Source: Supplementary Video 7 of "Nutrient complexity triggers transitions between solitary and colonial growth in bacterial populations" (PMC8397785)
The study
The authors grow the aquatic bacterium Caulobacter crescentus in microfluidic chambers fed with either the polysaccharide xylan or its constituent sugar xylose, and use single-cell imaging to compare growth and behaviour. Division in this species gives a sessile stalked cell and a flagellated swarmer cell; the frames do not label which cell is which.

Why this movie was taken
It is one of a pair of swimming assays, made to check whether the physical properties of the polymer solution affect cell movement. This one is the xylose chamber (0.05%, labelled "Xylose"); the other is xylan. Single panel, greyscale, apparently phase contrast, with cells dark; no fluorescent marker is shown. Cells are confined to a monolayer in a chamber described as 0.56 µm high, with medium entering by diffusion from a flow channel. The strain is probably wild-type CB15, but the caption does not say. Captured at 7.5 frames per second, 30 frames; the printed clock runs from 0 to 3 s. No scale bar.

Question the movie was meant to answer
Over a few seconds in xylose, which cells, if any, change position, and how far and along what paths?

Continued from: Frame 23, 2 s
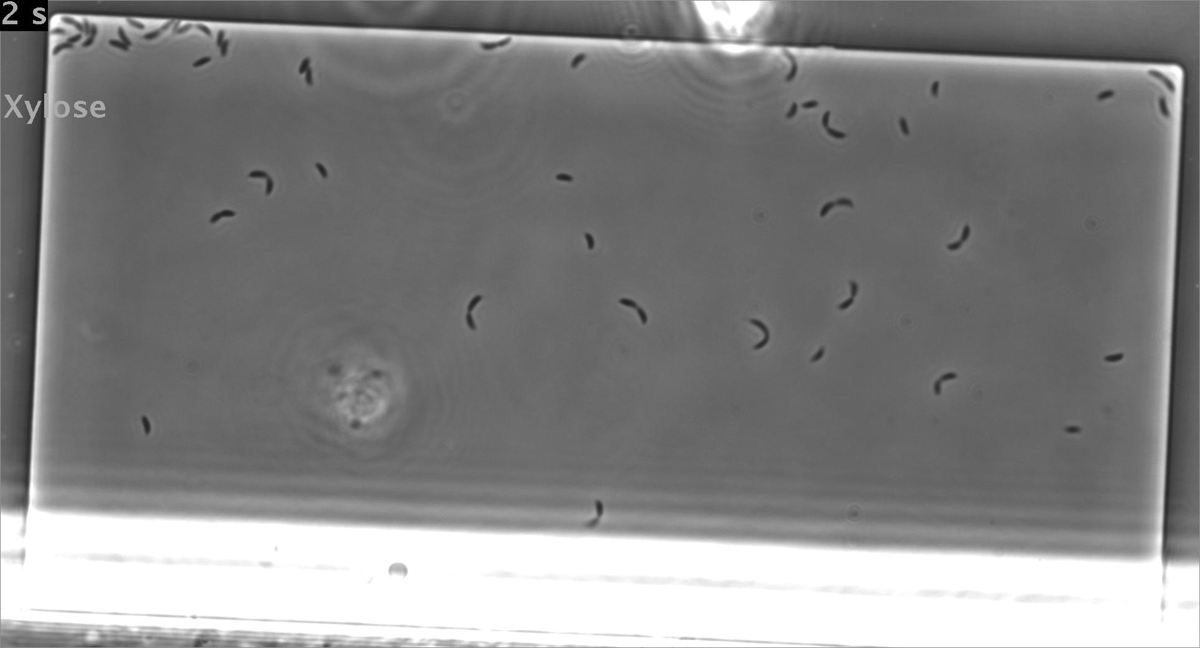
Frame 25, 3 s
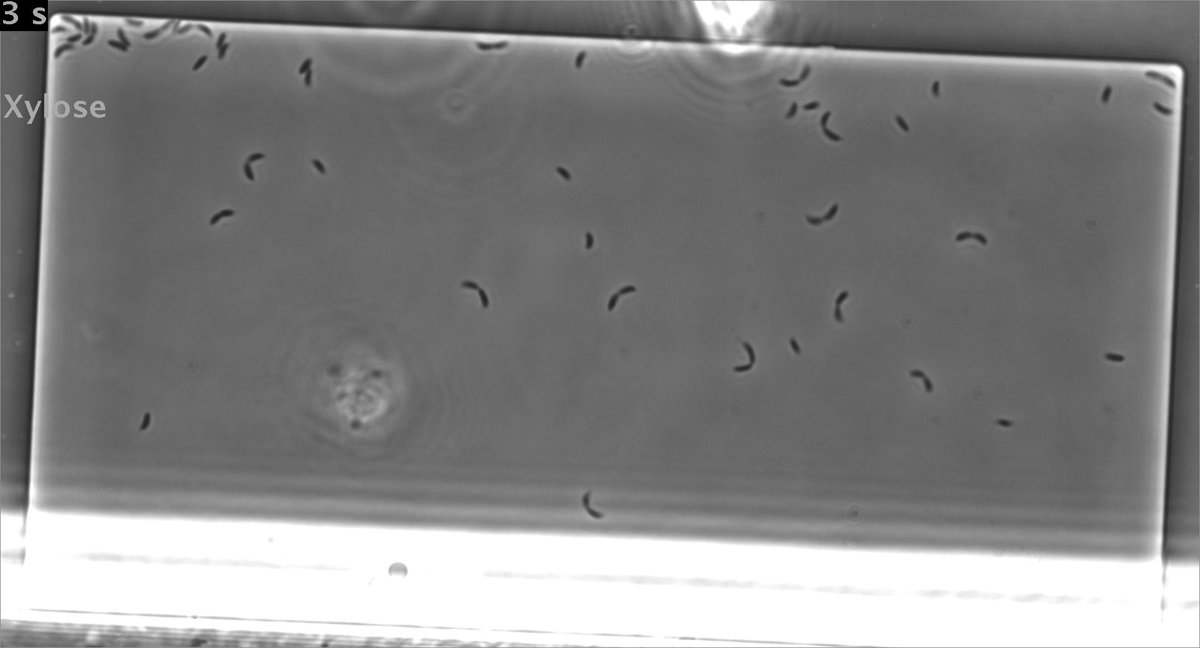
The probable swarmer that turned back keeps going the other way, which strengthens the case for a reversal over a bounce. It covers about 7.5 µm away from the side wall in two similar steps, near 28 µm/s, with its body still along the track. A motor switch would do this, since in other work Caulobacter swims forward and backward at almost the same speed (PMC9568603); the flagellum is not seen here.

The looper moves about 2.5 µm, turns roughly 115°, then moves another 2.5 µm, so its net displacement is under 3 µm. The swimmer that reached the chamber's end does not reappear.

The strongly curved pair that glided earlier stops spinning once more and glides about 3 µm, now channelward, at about 12 µm/s while turning only slightly. Its body has turned round since the first run, and the same thin tail, probably a stalk, again trails, so thrust seems to carry the same end forward each time; this would fit a motor that pulls during glides. Another pair slides about 2 µm sideways while rotating some 90°, closing a circuit about 4 µm wide that took roughly a second. Neighbouring pairs again spin in opposite senses, which suits self-generated thrust; short cells pivot, and the corner group stays crowded.

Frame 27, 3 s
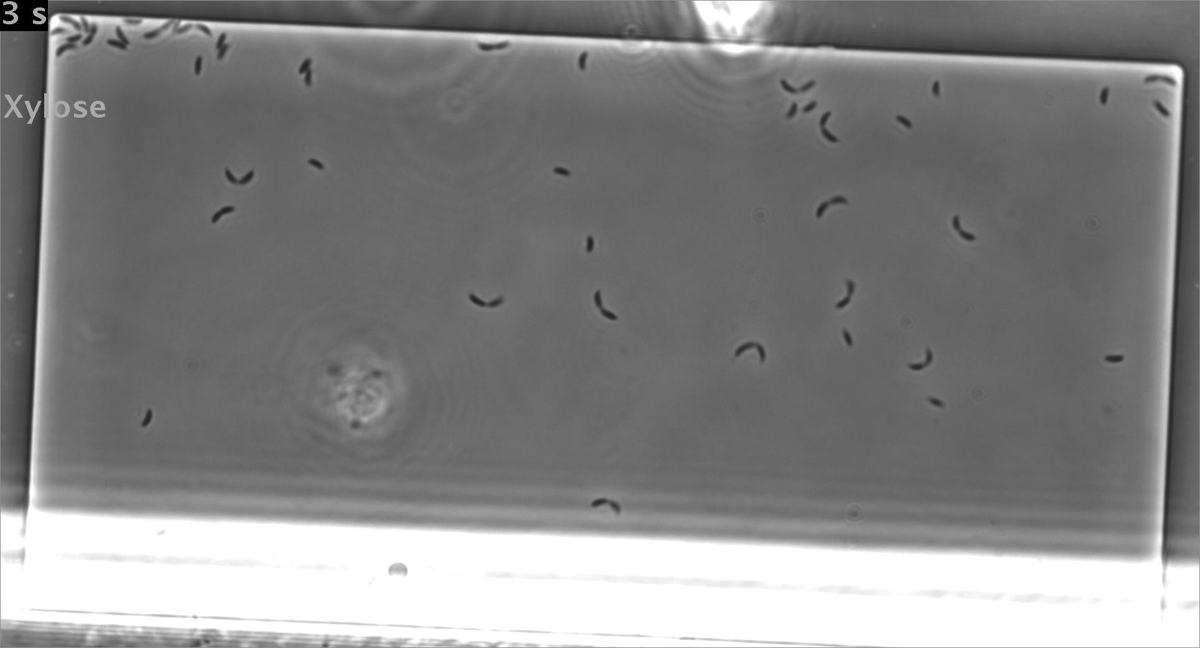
The probable swarmer that turned back keeps its new direction for another quarter second or so, covering about 7 µm in two steps of near-equal length (roughly 27 µm/s) while its course bends slightly away from the channel. Speed this steady over two successive intervals fits sustained thrust after a motor switch better than a brief rebound.

The looper also moves at about 24 µm/s, but turns roughly 70° between two steps of just over 3 µm. It nets about 5 µm, more than last time, so its turning is persistent but not uniform, perhaps as its wall contact varies.

No bent cell makes a fixed-posture run. Several, including the one at the channel edge, rotate more than half a turn with shifts of only 1–2 µm, and adjacent cells again turn in opposite senses. In these probable predivisional cells, flagellar thrust seems to go mostly into spinning. Short cells pivot, and the corner group stays put.

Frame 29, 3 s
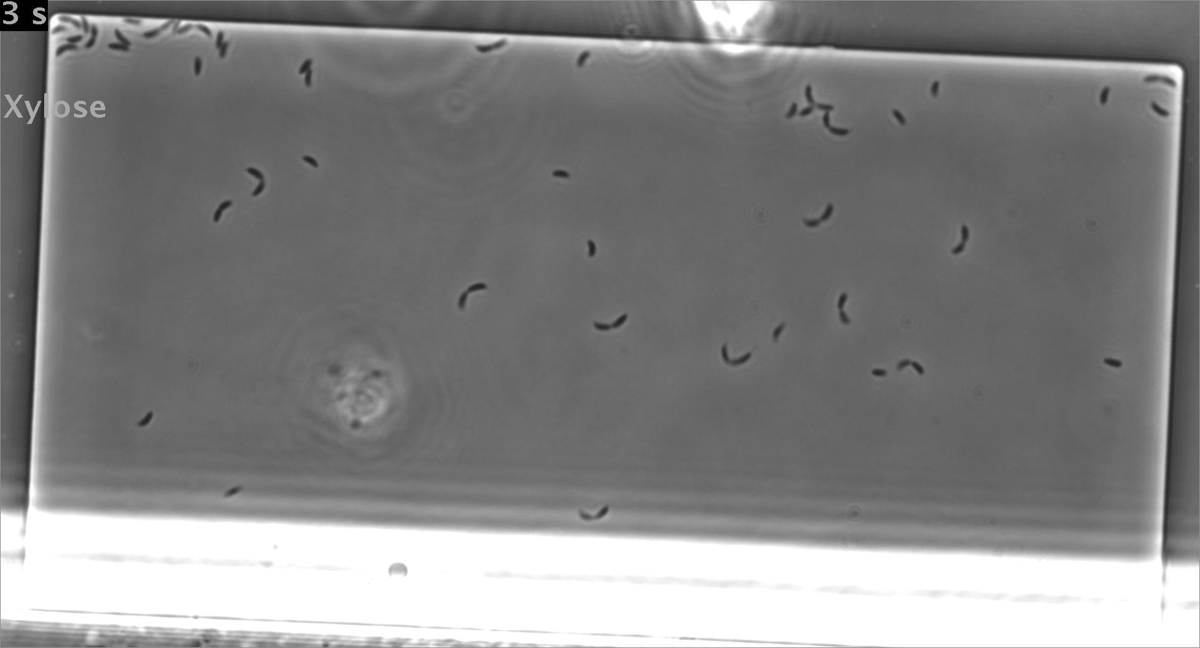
Another probable swarmer enters from the channel side, while the two already inside keep swimming. The newcomer emerges from the bright open edge and covers about 9 µm obliquely inward at roughly 34 µm/s, the second such entry seen. Chance arrivals under flagellar power would explain it, and nothing here shows attraction.

The reversed swimmer holds its course through a near contact with a spinning pair, covering about 7 µm at roughly 26 µm/s; only its second step is shorter, so contact may be starting to slow it. The pair itself, which had been turning about 50° per frame, now turns more than 100°; contact might have triggered this, or its own motor changed. The looper takes two steps of just over 4 µm with a turn of some 55° and nets about 7.5 µm, so its path opens out as it swims faster, near 32 µm/s.

Most bent cells turn roughly 80–180° within 1–2 µm, some in opposite senses. One near the far wall rotates and shifts about 2 µm channelward into its neighbours, so spinning cells can collide. Short cells pivot, and the corner group stays crowded.

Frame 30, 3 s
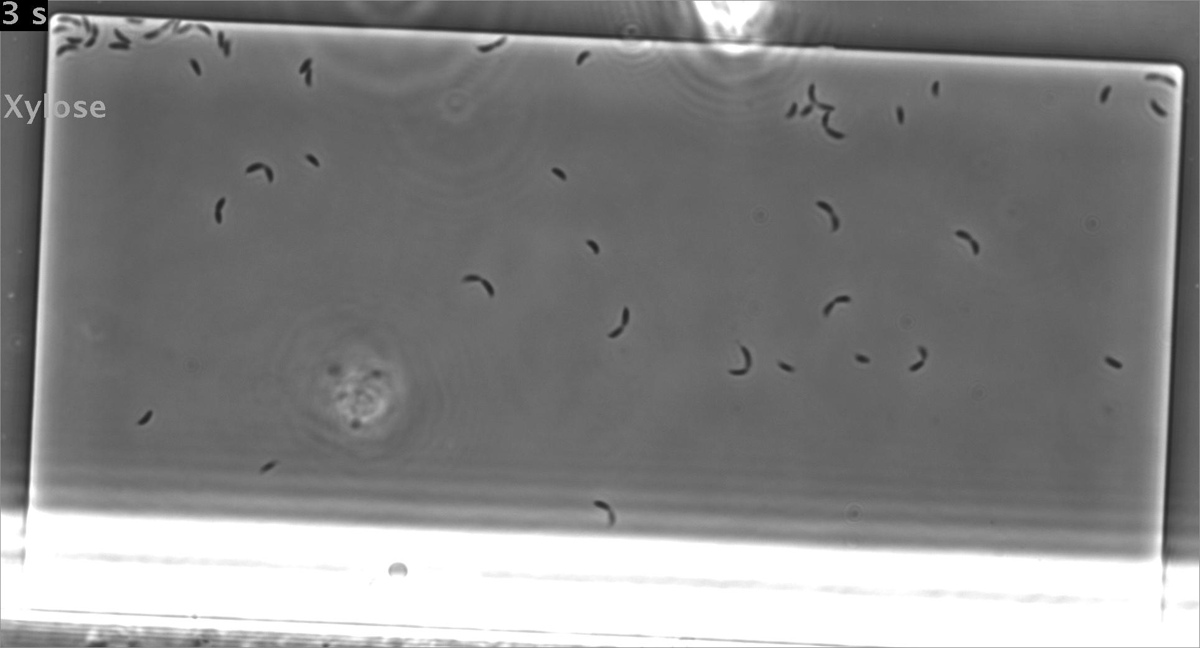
The three probable swarmers still travel, but no longer at matching speeds. Over what is probably one frame step (about 0.13 s), the newcomer runs some 4.5 µm obliquely inward with its body along its track, near 34 µm/s, so its entry continues as sustained swimming. The looper moves about 4 µm channelward and swings its body by roughly 90°, arriving near a curved cell. The reversed swimmer, now leaving the spinning pair, covers only about 2.4 µm, near 18 µm/s, while holding nearly the same heading. Lingering drag from that pair, wall contact or a brief motor pause could each explain this slowing; one step cannot distinguish them.

Most pinched cells turn 40–105° with shifts of about 1–1.5 µm, some neighbours in opposite senses, so thrust still goes mainly into spinning. The corner group stays crowded. At any moment in this xylose chamber, then, only a few short cells travel far, while most other cells spin, pivot or stay nearly still.

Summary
In Caulobacter crescentus, a flagellated swarmer disperses while its sister usually stays sessile. In this xylose chamber, motility took several forms. From the first second, two short cells, probable swarmers, swam at about 25–30 µm/s, one fairly straight and the other in loops. Two others entered from the channel side, late in second 1 and in second 3, at about 33 µm/s; the earlier one probably left at about 2 s. The straighter swimmer apparently reversed late in second 2 and kept its new direction into second 3, as a flagellar motor switch would allow.

Most long, pinched cells, probably predivisional, spun at steady rates of about 40–100° per frame, neighbours often in opposite senses. One stopped spinning, glided about 18 µm away from the channel between about 1 and 2.4 s, spun again, then made a shorter glide the other way. A second slid about 7 µm along the far wall. This suggests that flagellar thrust acts before sisters separate, usually producing rotation rather than travel. Many short cells pivoted in place, and the corner group persisted while its members shifted. Differing directions and speeds argue against shared flow; flagella and holdfasts were not resolved, though a few bent cells showed a thin polar tail, probably a stalk.

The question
A few short cells travel far: four probable swarmers in all, usually covering 3–4.5 µm per frame step. Their paths are straight, gently curved, looping or reversed; the looper turns in one sense throughout, 50–115° per frame, and ends about 1 µm from where it began. One pinched pair makes a long glide and another a wall slide; most others spin, with one circling a path about 4 µm wide. Short pivoting cells mostly end within 1–3 µm of where they began. The corner group keeps its place, but some members pivot and shuffle. One bent cell near the far wall only jitters.

The movie answers this clearly for the obvious swimmers, but only partly for the whole population, because rotation is coarsely sampled and flagella are unseen. It cannot show xylan's effect alone. In the xylan partner movie cells also swim, and the longest clear runs are near 30 µm/s, so the two look similar in this small sample.

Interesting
First, one probable predivisional pair alternates between spinning and gliding, with the same thin tail trailing in both glides. If the tail is the stalk, the flagellated end leads, so pulling might drive glides and pushing might drive spins. The alternation is clear; the motor direction is a guess. Predivisional flagella are known to switch direction in other work (PMC9568603). Labelled flagella, filmed faster, with motors locked in each direction, would test this.

Second, one swimmer loops persistently while others at similar speed run straighter. Wall drag on a rotating body or motor direction could set the turning, limiting how far a cell explores. The bias is well supported within this cell; its cause is uncertain. Tracking many cells in chambers of different heights would help separate these causes.

Third, many short cells pivot without travelling, so short length alone does not predict swimming. For most, the turns go back and forth and are about the size expected from Brownian motion, so they need no thrust or tether; two kept turning one way through more than 200°, which could be weak thrust, loose tethering or chance. I am confident of the pivoting, not of the attachment. Holdfast staining, a motor-deficient mutant and following the same cells for minutes would help.

